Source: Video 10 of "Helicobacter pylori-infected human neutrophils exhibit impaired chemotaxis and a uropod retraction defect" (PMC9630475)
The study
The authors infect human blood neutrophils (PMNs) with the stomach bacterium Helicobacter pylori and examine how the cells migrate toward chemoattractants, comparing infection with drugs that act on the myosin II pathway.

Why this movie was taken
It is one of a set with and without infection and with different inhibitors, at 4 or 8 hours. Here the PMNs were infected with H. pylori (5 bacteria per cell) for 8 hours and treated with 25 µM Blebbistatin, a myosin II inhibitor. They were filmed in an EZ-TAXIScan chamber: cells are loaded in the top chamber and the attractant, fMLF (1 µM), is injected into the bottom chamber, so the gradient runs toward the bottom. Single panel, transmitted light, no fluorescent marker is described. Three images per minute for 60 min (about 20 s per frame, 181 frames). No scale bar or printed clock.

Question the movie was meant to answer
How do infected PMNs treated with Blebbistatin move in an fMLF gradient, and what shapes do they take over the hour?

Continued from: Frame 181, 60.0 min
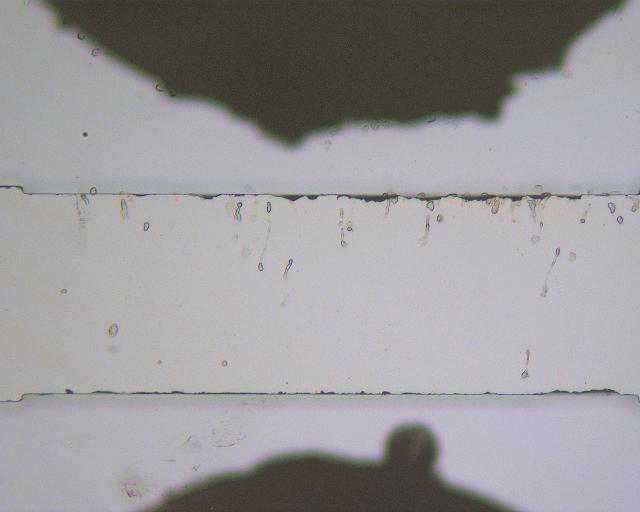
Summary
In fMLF gradients, neutrophils normally couple a Rac- and Arp2/3-driven actin front to a rear retracted by RhoA and myosin II; mouse neutrophils with weak RhoA and myosin signalling polarize but keep long, unretracted tails (PMC3808352). Here, infected cells under Blebbistatin behave in a similar way. Fronts enter the terrace by 2.3 min, but most cells have nearly stalled by 6.7 min. From then on many are a body near the upper lip joined by a beaded stalk to a bulb or pale front that repeatedly fills and flattens.

Some fronts come away. The bulb near the right end snaps its stalk between 20.3 and 20.7 min, then climbs steadily to the lower lip by 44 min while its body stays behind. The early leader probably also came off a stalk, at about 4 min; it passes halfway by 20.7 min and stalls after 39 min. The only whole-looking cell to reach the lower lip is the elongated one at the far left, also by about 44 min.

The long-threaded cell and the later inchworming cell are the same. Its link is seen again at 24–24.7 and 30.7–32 min, so it probably never broke; its body then catches up and the cell nears the lower lip by 60 min. Another cell, at the left, ends with its front about three-fifths of the terrace ahead of its body.

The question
Infected, Blebbistatin-treated neutrophils still sense and move toward fMLF, but few travel far. Their commonest distinctive shape is a body, a thin and often beaded stalk, and a distant bulb or flat front (8.0, 26.3 and 36.3 min); others stay compact near the lip, and small tailless pieces crawl alone.

The companion 8-hour movies suggest which treatment does what. Uninfected cells under Blebbistatin make the same parallel stalks, whereas infected cells without the drug are mostly compact with short tails, so the stalks follow the drug. By about 40 min the lower half of the terrace holds roughly 4 of 27 detected bodies and fronts here, 26 of 34 with Blebbistatin alone, and 12 of 19 with infection alone, where many have already crossed. Poor travel is thus greatest with both. This is one movie each, with unequal loading, and pieces are counted with cells, so it is a lead rather than a test.

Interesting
1. Small freed fronts can outrun the cells they came from. The right-end one and the leader cover about half the area of compact cells in the drug-free movies, and neutrophil pieces without a nucleus can stay motile (PMC13419584). I am confident that the right-end bulb broke free, less so about the leader, and have no evidence on nuclei. Nuclear and membrane dyes would settle it. They also matter for scoring: counting such pieces as cells would overstate migration.

2. Tips on stalks fill, flatten and refill (28–30 min), and beads run along the long thread (24–28 min), which could mean pressure or actin waves move cytoplasm through the tether. I am fairly sure of the shape changes, but not of the flow. Labelled cytoplasm and F-actin, with photoactivation in the body, would test it.

3. The long-threaded cell recovers slowly: its body advances while its tip is nearly still (30–36 min), then it inchworms. Adhesion turnover, membrane tension or residual myosin could release the rear. Integrin imaging, a Blebbistatin dose series and integrin blockade could separate these. Why infection and Blebbistatin together seem worse than either alone is open; comparing adhesion strength in infected and uninfected cells would be a start.

